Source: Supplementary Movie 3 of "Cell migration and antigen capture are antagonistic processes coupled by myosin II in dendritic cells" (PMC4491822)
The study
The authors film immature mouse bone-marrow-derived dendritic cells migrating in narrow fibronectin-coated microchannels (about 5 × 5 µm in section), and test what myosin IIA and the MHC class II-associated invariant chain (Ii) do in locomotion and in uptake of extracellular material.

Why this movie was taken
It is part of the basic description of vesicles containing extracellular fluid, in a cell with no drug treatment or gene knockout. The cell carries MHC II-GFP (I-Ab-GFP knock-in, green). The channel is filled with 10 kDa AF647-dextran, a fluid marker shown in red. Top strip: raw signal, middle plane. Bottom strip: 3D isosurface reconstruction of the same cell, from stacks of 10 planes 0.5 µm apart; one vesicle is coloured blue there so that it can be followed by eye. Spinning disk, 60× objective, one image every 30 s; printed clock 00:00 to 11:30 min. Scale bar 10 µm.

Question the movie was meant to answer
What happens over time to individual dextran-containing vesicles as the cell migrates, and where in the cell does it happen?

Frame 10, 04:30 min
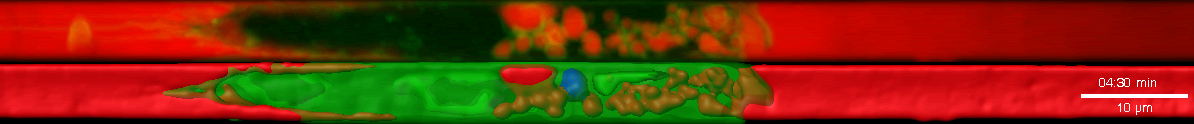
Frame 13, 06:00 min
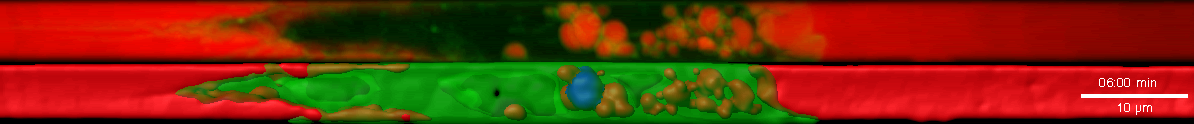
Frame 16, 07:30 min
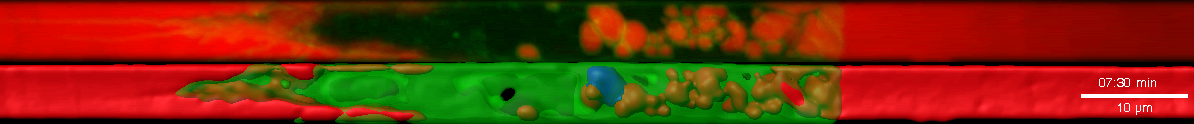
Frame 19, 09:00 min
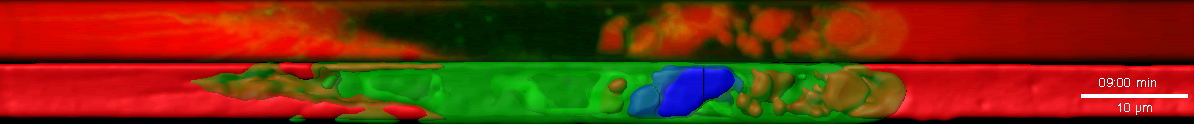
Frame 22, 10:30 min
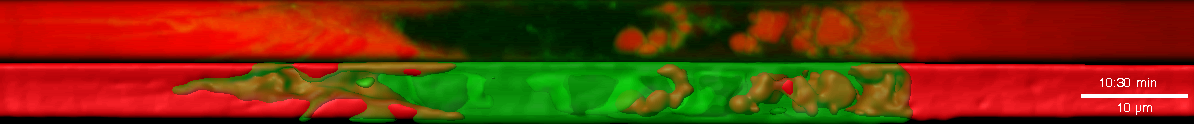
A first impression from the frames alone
Large, recently merged vesicles are lost before smaller ones lying nearer the body. Seen: at 04:30-05:30 the 4-5 µm wall-hugging vesicle disappears, while a small wall-side vesicle next to it persists to 08:00 with the body passing it. At 09:00-10:30 the marked compartment, enlarged by apparent fusion at 08:00-09:00, empties while two or more smaller vesicles between it and the body stay filled. Loss is therefore not a simple rear-first queue, and closeness to the body is not enough. Inference: size, wall contact, tension or a change in identity after fusion may license release, so homotypic fusion could be a step toward discharge. There are only two clear cases, and the small isolated vesicle, lost at 08:30, shows that small ones can go too.

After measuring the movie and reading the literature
Big merged vesicles sometimes empty out of turn
In a crawling dendritic cell two large merged fluid vesicles emptied while smaller ones nearer the nucleus stayed full, but in 13 losses from two cells this clearly happened only 3 times, and closeness to the nucleus forecast loss better than size did.

The first reader claimed that large, recently merged vesicles empty before smaller ones lying nearer the body. Both cases are in the pixels. The wall-hugging vesicle (4.0 µm) falls from a peak of 236 to 24 between frames 10 and 12, while a 1.5 µm vesicle nearer the body holds at about 150 until frame 17. The marked compartment, 5.0 µm after two vesicles become one at frame 17, empties by frame 22 while two of 2.4-2.8 µm behind it stay full. Extracellular level and the 3D strip rule out bleaching and focus. A strict rear-first queue is wrong.

These are exceptions. In 13 hand-listed losses from two cells, 3 are clearly out of order (2 of 6 here, 1 of 7 in the wild-type cell of Movie 4). The nearest vesicle was lost in 7 of 13, the largest in 4 of 13. Size looks predictive here (p=0.013), but not after removing the two cases that suggested it (p=0.127), and not in Movie 4 (p=0.55). Distance holds in both cells (p=0.043, or 0.001 without those cases; p=0.008). Samples are small and events dependent. Fusion is not a prompt trigger: the wall vesicle was assembled by frame 6 but displayed as exposed only at frame 10.

Both large compartments are displayed as open to the outside before or while they empty, but the other four losses here show no such opening. I tested whether discharged fluid brightens the wall gap. One event in Movie 4 seemed to show it, yet none of 13 losses exceeded the 90th percentile of control windows, and in this movie the wall did not brighten after any loss. So release into the wall gap is not shown by my measurement; that the content leaves the cell rests on the isosurface display and on the paper's own reading.

My reading is that position sets a tendency and that opening to the outside, when it happens, can take a large merged compartment out of turn. Draining of merged vesicles as one unit, as in compound exocytosis, is possible but untested.

The paper reports release in front of the nucleus with this same vesicle; in the parts I read it does not discuss order, fusion or survivors. Discharge of large fluid vacuoles, compound exocytosis and enlargement before release are known elsewhere. What is left is a small addition: real exceptions to a positional tendency. Fast 3D imaging of many cells with a membrane-impermeant quencher outside, scoring connection, diameter, wall contact and distance for every vesicle, would decide.

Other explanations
1. Distance alone, as a strict rear-first rule. FOR: nearest lost in 7 of 13. AGAINST: 3 of 13 clear exceptions; for the marked compartment every other rear vesicle was nearer (fraction 1.00). As a strict rule, about 5%; as a noisy tendency with random exceptions and no role for opening, about 20%.
2. Size or recent fusion licenses release (first reader). FOR: this cell, mean fraction of larger neighbours 0.20 (p=0.013). AGAINST: without the two generating cases 0.30 (p=0.127); Movie 4 WT 0.50 (p=0.55), with the smallest of the set lost in 2 of 7; largest lost in only 4 of 13. The wall vesicle was assembled by frame 6 but exposed only at frame 10. About 10%. With so few events a modest size effect is not excluded.
3. Artefact (focus, threshold, bleaching, transfer to a neighbour). AGAINST: isosurface agrees; extracellular level steady; total signal falls. Partial transfer in case 1 is not excluded: blue grows from 2.9 to 4.2 µm at frame 12, while also taking in a 3.4 µm neighbour. Under 5%.
4. Osmotic shrinkage, known in macrophages (PMC9630563). AGAINST: it should concentrate dextran, yet peak signal falls too; Movie 4 event B, a 3.3 µm vesicle shrinking to 1.6 µm, could be this or partial emptying. Under 5% for the two main cases.

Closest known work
Nearest: PMC4491822 (source, opened): same cell, same release in front of the nucleus, same vesicle. Left as new: 3 of 13 losses out of rear-first order, and distance outperforming size.
PMC6023832 (opened, passages): dextran-labelled endocytic vacuoles in acinar cells fuse with the plasma membrane and release content; describes compound exocytosis of secretory granules. Same: large fluid vacuoles discharge. Differs: secretory cell, no order test.
PMC7262877 (opened, passages): Dictyostelium postlysosomes enlarge before exocytosis, and copine A mutants release them before full size. Same: enlargement before release. Differs: no position data.
PMC9630563 (opened, passages): review of macropinosome shrinkage by ion and water efflux. Differs: not discharge.
PMC9203271 (title and opening only): chloride channel in macropinosome shrinkage.

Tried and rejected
Wall-gap brightening as a sign of discharge: in event C alone it looked convincing against one quiet stretch of wall, but against 52 control windows in Movie 4 and 40 in the main movie it is not significant in any of 13 losses; withdrawn as evidence. In Movie 4 event G the top wall brightens (65 to 122), but only at frames 34-35, after the compartment is already dark at 31; it may be fluid re-entering. Brightness as a sign of opening: intact and exposed vesicles have similar peaks (233 and 236). Fixed-window integration confounds loss with advance of the body. Ii-/- strip reaches near saturation (253-254). No automated survival analysis, because touching vesicles merge in segmentation. Dextran leaving into the cytosol was not tested. Papers on dendritic-cell hydraulic resistance were searched but not found.

